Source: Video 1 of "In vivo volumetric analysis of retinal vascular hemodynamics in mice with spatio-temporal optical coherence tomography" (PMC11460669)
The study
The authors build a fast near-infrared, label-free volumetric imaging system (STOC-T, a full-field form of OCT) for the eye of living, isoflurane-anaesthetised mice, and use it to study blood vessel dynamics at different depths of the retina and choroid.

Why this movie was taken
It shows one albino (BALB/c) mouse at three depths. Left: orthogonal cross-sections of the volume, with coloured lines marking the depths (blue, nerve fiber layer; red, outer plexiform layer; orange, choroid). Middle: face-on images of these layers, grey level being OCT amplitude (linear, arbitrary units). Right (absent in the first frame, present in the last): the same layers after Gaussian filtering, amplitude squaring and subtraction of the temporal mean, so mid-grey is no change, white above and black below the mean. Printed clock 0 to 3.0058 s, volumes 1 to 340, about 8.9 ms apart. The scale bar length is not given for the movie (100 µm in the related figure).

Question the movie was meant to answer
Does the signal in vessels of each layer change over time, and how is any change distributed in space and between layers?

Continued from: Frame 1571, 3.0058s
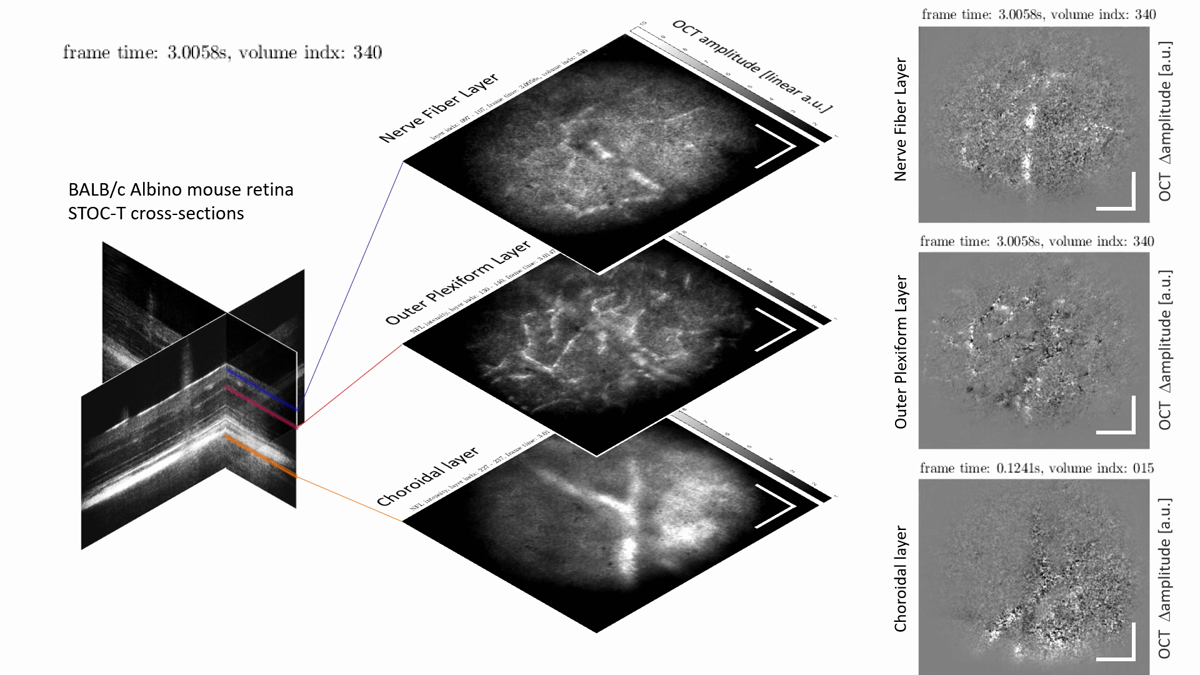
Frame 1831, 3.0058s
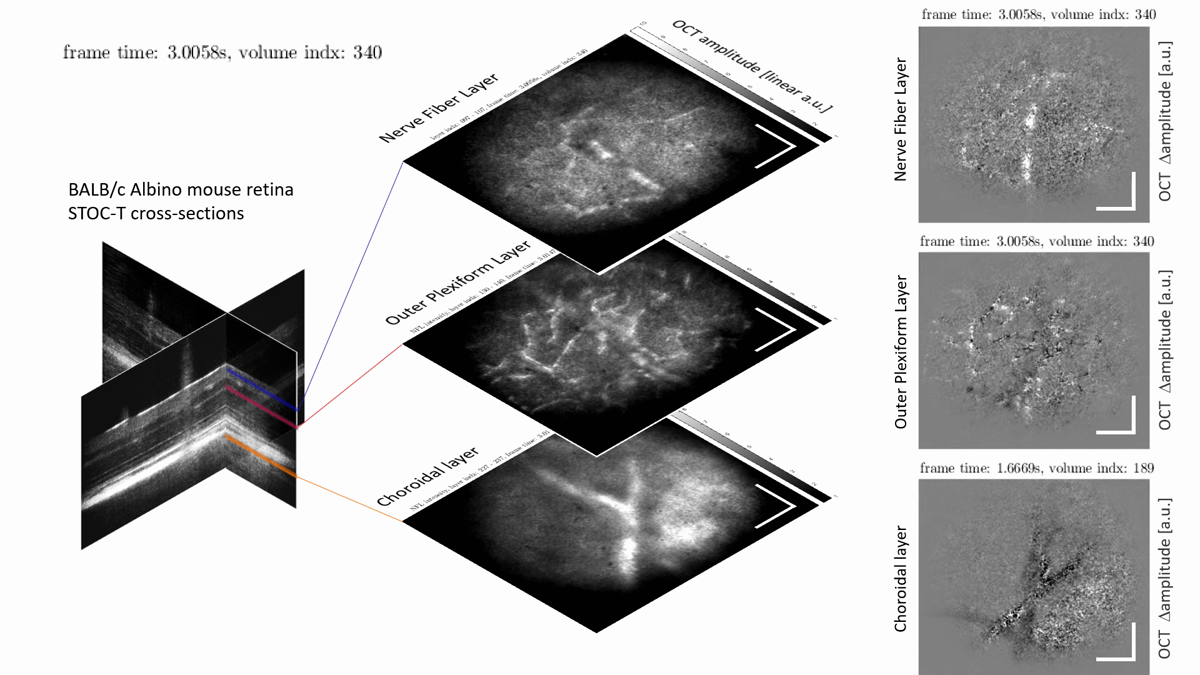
The choroidal layer pulses once per heartbeat, with its vessels brightening together nine times between 0.124 and 1.667 s. The arms of the Y are above their mean at 0.381, 0.896 and 1.410 s, and below it at 0.638, 1.153 and 1.667 s. That slow-looking alternation is a stroboscopic view of the beat, close to 6 per second, which also drives the superficial vessels.

The neighbours do not simply mirror the vessels. Tissue enclosed by the fork moves with the arms, tissue on the far side hardly changes, and one patch beside the Y often does the reverse but also follows a slower rhythm near 2 per second. That slower component is probably breathing; a 1.95 Hz component was found in mouse retina under isoflurane and attributed to respiration (PMC8884196).

The choroidal vessels brighten when the superficial vessels dim. If both accelerate in systole, faster red cells cannot be dimming the choroidal signal in the same simple way. Beneath the superficial vessels the pulse traces their course, and the study's companion movie labels this pairing a flow-related artifact of Doppler broadening. The fork's own arms lie away from those vessels, so their pulse probably includes choroidal flow, although fast blood can shift its own light in depth. The retinal maps are held at 3.006 s.

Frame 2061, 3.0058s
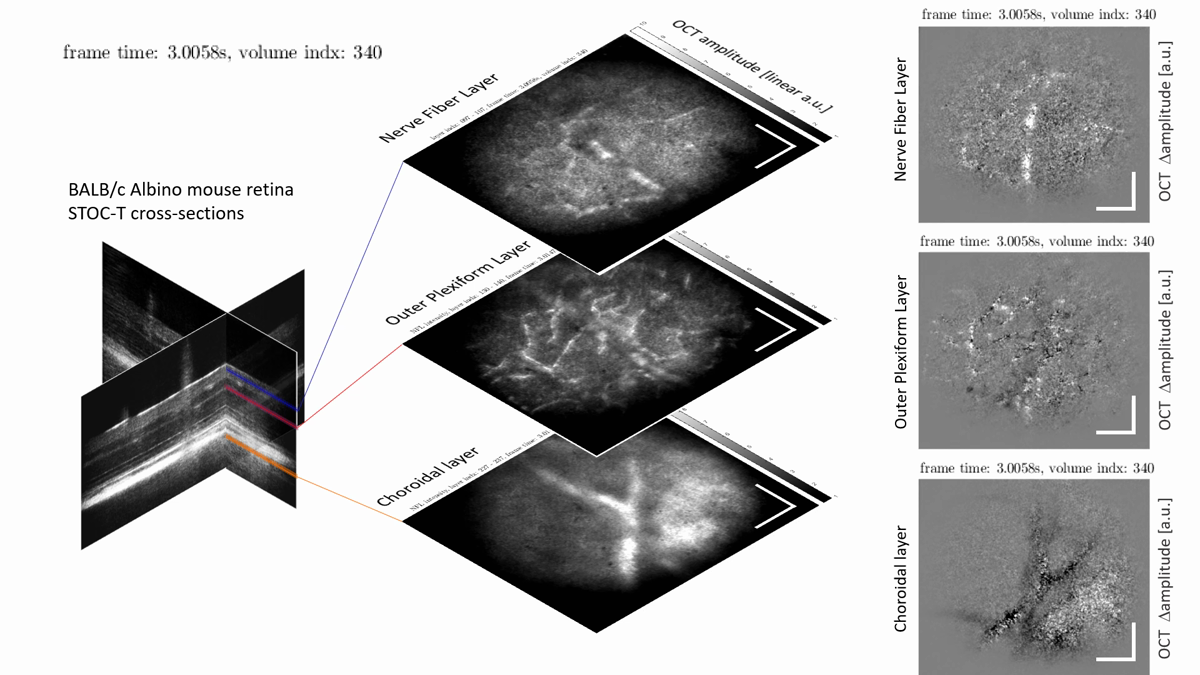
The choroidal layer keeps pulsing to the end, with eight more bright phases of its vessels. The Y is mostly above its mean at 1.880 and 2.563 s and clearly below at 2.793 and 3.006 s. The mixed state at 2.110 s is a crossing within one beat, caught as the arms fall from a peak near 2.05 to 2.08 s. The side patch of tissue is also low then because it does not follow the heartbeat closely; its slower, probably respiratory, swings add to the pulse. The lower limb of the Y sinks gradually below its mean as the recording goes on. The oblique superficial vessel above the same part of the field sank too, so illumination or eye drift is likelier than a fall in choroidal flow.

All three maps now share one instant: the superficial vessel is bright, the deep capillaries are patchy and the choroidal vessels dark. This is the pairing repeated through 18 beats, not a chance moment. The beds share one rhythm but not one sign. Arrival half a beat apart is an unlikely explanation; opposite optical responses to a nearly simultaneous pulse fit better, especially where choroidal change traces the superficial vessels. The signal therefore times the beat well but does not by itself give flow speed or a true arterial delay.

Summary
The mouse retina has two blood supplies. Superficial vessels in the nerve fiber layer feed capillaries down to the outer plexiform layer, and the choroid supplies the photoreceptors. Over 3.0058 s vessel layout held while backscatter, probably largely from red cells, pulsed about 6.05 times a second (18 beats, about 360 per minute) in all three layers. The central and oblique superficial vessels dimmed together on every beat, for example at 0.06 s, and were bright at 0.319 and 3.006 s; their apparent fading at 1.61 s was a crossing of the mean. The choroidal layer brightened as they dimmed: the Y was dark at 0 s, bright near 0.075 s and dark at 3.006 s. The deep capillaries changed segment by segment, with only a weak heartbeat component. Faster red cells probably blur interference and lower superficial amplitude (fringe washout, PMC11160951), so a dark vessel need not hold less blood. A slower rhythm near 2 Hz, probably breathing, and a gradual dimming of one part of the field are added.

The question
Vessel signal changes over time in all three layers, at one heartbeat rhythm but with different distributions and signs. Superficial vessels change along their length, about 11% either side of the mean in raw amplitude, while tissue between them changes by about 0.2% at this rhythm. The capillary plexus is patchy, but a central band following the choroidal Y and a spot beneath the superficial vessel pulse with the heart. In the choroidal layer the pulse follows both the arms of the Y and the course of the overlying superficial vessels. The central superficial vessel and choroidal arms are in opposition (correlation -0.94), superficial dips and choroidal peaks falling within about 10 ms. A true arterial delay is not established, because optical effects can reverse the sign and the data are smoothed over tens of milliseconds.

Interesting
First, much of the choroidal pulse has the shape of vessels in a different layer. The study's companion movie pairs a superficial vessel with its choroidal "shadow" and labels this a flow-related artifact of Doppler broadening, so part of the choroidal signal reports retinal flow. I am confident of the overlap and less sure whether smeared light or a changing shadow dominates. Comparing wavelength-sweep speeds, or correcting Doppler broadening, would separate them.

Second, the band shaped like the choroidal Y in the outer plexiform layer pulses with the choroid. Light from fast choroidal blood appearing too shallow is likelier than capillary flow, with moderate confidence. Following the pulse through every depth between the two layers would test this.

Third, capillary segments fluctuate separately. Slow variation in red-cell traffic is plausible, but speckle looks similar and single cells, near 100 per second in mouse retinal capillaries (PMC8842443), cannot be resolved here. Pulsatile capillary flow is known (PMC6516827), so the weak beat does not show steady flow. Labelled red cells, or a recording after death, would test this. Large axial motion is an unlikely cause of these changes: another recording in the study shows pulse displacements on a scale of only a few hundred nanometres.

